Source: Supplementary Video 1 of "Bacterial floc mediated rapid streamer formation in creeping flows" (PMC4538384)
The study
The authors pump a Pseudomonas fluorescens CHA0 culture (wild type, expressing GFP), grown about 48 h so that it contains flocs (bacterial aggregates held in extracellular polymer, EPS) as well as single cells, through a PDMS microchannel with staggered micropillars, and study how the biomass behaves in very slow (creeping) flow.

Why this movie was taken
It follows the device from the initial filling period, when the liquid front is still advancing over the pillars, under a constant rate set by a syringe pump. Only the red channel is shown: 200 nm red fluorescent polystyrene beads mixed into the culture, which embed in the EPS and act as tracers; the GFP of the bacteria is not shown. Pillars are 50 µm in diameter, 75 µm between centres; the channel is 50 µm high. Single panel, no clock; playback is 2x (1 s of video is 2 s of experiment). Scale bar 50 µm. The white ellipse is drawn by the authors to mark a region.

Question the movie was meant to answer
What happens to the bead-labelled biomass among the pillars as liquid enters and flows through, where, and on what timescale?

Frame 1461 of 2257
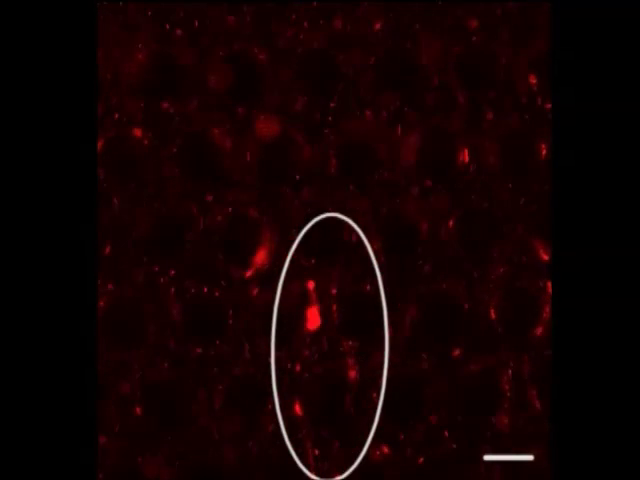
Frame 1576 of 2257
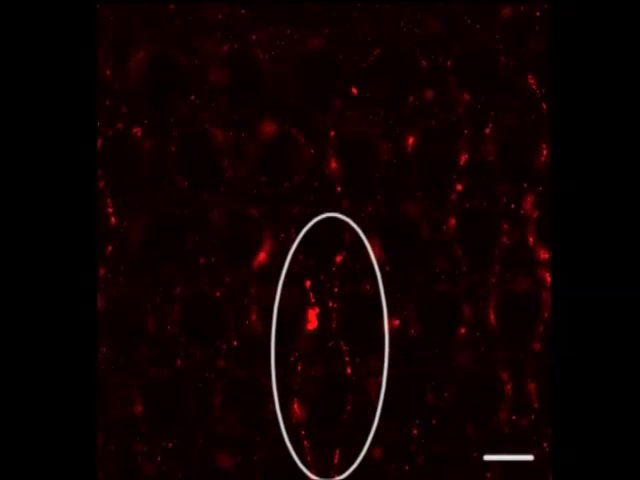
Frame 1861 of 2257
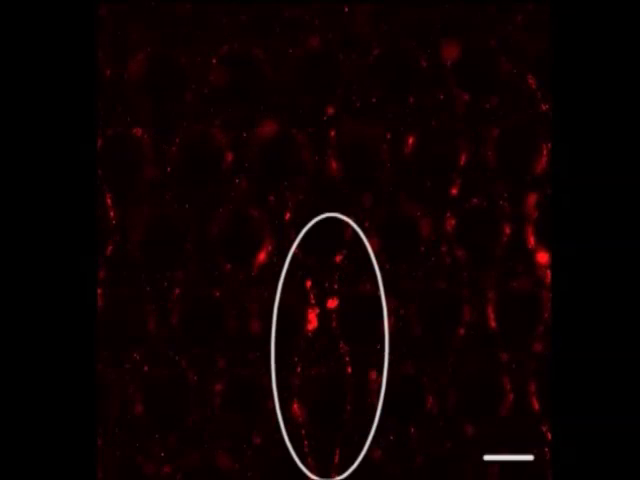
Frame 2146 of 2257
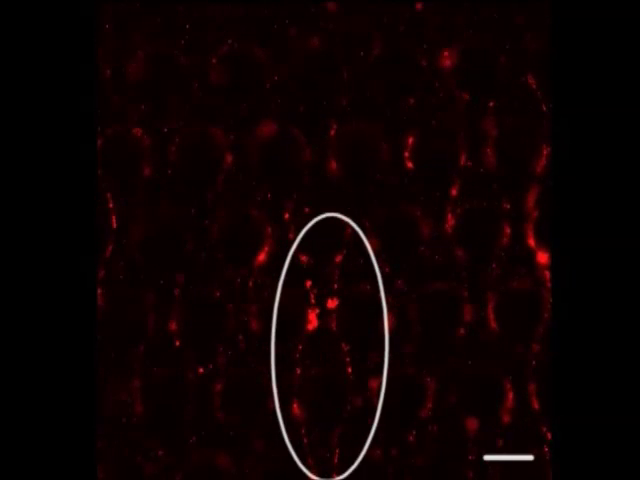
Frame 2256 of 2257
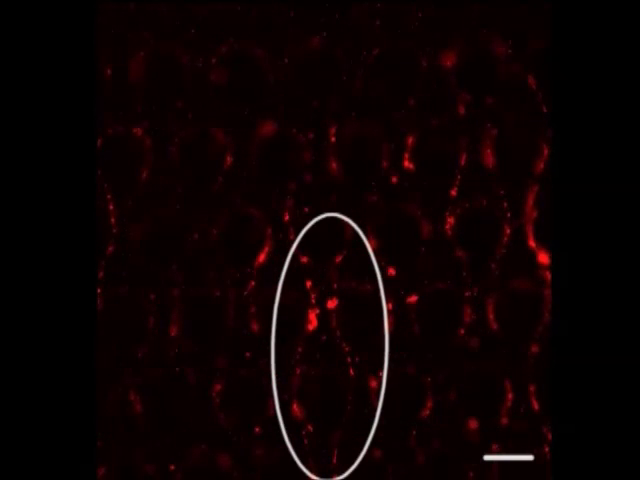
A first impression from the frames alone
The neck of the stretched floc thins to a beaded strand while its length stays fixed. Seen: at 1461 a thick neck joins the knob and head. By 1547-1576 it is a thin strand with discrete bright points, yet knob and head stay about 35 µm apart to the end. Established knowledge: a viscoelastic filament held at both ends can drain and thin at constant length, and can form beads on a string; a filament that only creeps should lengthen. Inference: the neck may be draining or shedding soft material and leaving a load-bearing EPS core that strain-hardens. Wall attachment of both ends with loose material eroding between them would look the same, and the points may simply be tracer beads exposed as the field dimmed.

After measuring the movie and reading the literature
The "thinning" floc neck is a focus change
A strand joining two parts of a stuck bacterial clump appears to thin into a string of dots, but later it thickens, blurs and sharpens back to the same dots together with unconnected objects nearby, so the sudden thinning is best explained by the microscope going in and out of focus.

No z-data exist for this movie, so the focus explanation is an inference, and a simple blur model does not fully fit the floc. The evidence is nevertheless strong.

A floc arrives between frames 1457 and 1461 and lodges among the pillars as a knob joined to a larger head downstream. The first reader saw its neck thin to a beaded strand at constant length and suggested draining to a load-bearing EPS core.

The apparent thinning is in the pixels. Width falls from about 7.5 to 5.5 µm by 1509, then steps from 5.6 to 4.2 between 1513 and 1517, when dots resolve, and ends near 3.5. But the head loses a third of its area and the knob nearly 40%, in step with the neck (rho 0.89).

The movie supplies its own test. At 2093-2117 the neck becomes thick and smooth again, while the head, the second floc and separate bead chains swell. By 2129 all are sharp and the same dots are back (correlation 0.95). Drained or eroded material cannot return and vanish in a few seconds. Among 57 stuck sites outside the floc, 43 of the 56 that changed at both steps changed in opposite directions at 1513 and in the later defocus; 23 show the floc's own down-up-down pattern and 13 its mirror. None of 30 null intervals matched the correlation of -0.42. Near the floc most sites shrank at 1513 (18 of 23), but on the left most grew (10 of 16). Both signs fit a moving focal plane better than dimming. I infer that the "beads" are tracer particles coming into focus.

Against this, 21 of 57 sites follow neither pattern, the left side was evenly split in the later defocus, sharpness indices were uninformative, and the slower narrowing before 1509 has no demonstrated focus partner. A modest real loss then is not excluded.

Length is not constant. Knob-head distance rises from 32.6 to 36.5 px as the knob shifts upstream and the head stays put. Only 3 of 57 other sites move as far, so this is not drift. It may be a small rearrangement or tilt, in one floc. The head lies close to a pillar wall, which may hold it.

Supplementary Video 2 starts later and lacks this floc; 54 strand spots there do not shrink. All source figures and both supplement pages were viewed; none reports this. The nearest opened paper, PMC4997318, describes necking to rupture in the same system. Nothing new is established; the finding is mainly an imaging artefact.

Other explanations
(a) Viscoelastic draining or beads-on-a-string at constant length: about 3%. For: narrowing and dots look right. Against: reversible, step-like, shared with unconnected objects, and length is not constant. The dots are most simply the 200 nm tracer beads (inference from Methods).
(b) Real erosion or rearrangement in the first few seconds, added to focus: about 30% as a minor part, not exclusive of focus. For: width 7.5->5.5 px and integrated neck signal 634->510 before the step; blur alone does not recover the head area. Against: the integrated signal returns to 614 in the later defocus, so it follows focus and haze.
(c) Exposure or display dimming alone: about 4%. For: field median falls 21->15. Against: peak neck brightness rises 104->134 as width falls, and sites change in both directions.
(d) Wall attachment: compatible with focus, not testable in z here. Head centre is 32 px from a pillar centre with edge radius about 27 px (coarse fit), so the head plausibly touches the pillar; the knob is 38 px away.
(e) Codec artefact: about 3%. Blocking is visible; return of the same dots argues against it.

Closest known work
Nearest opened: PMC4997318 (passages), same group, bead-seeded floc streamers in pillar flow that creep and then fail locally by necking. Same: material, tracers, necking idea. Differs: stretching to rupture, not thinning at fixed length. PMC4538384 (source, opened in full): same floc system, stretch and creep; no neck width. Not opened, abstract only: PMC8526168 (simulated viscoelastic streamers), PMC9611572 (capillary thinning of polymer threads between fixed droplets). Left as new: nothing established.

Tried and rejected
Field sharpness (DoG percentile, high-frequency power) failed its positive control, the 2093-2117 defocus; the DoG region also included the drawn ellipse. Median size of moving spots showed no step at 1513, so it gives no support; they may lie at all depths. Unpaired field-wide size ratios depended on which frames picked the objects (0.78 vs 1.06), replaced by paired counts. Defocus-vs-recovery rho -0.66 and the 46 of 56 reversals share frames; the null reversal fraction is given for that reason. A gain-and-clip blur model did not fit the head. Knob area at 1513 and head area at 2061 are single-frame outliers (a passing particle at 1513). Not possible here: confocal z, raw fixed-gain data, flow step-down.

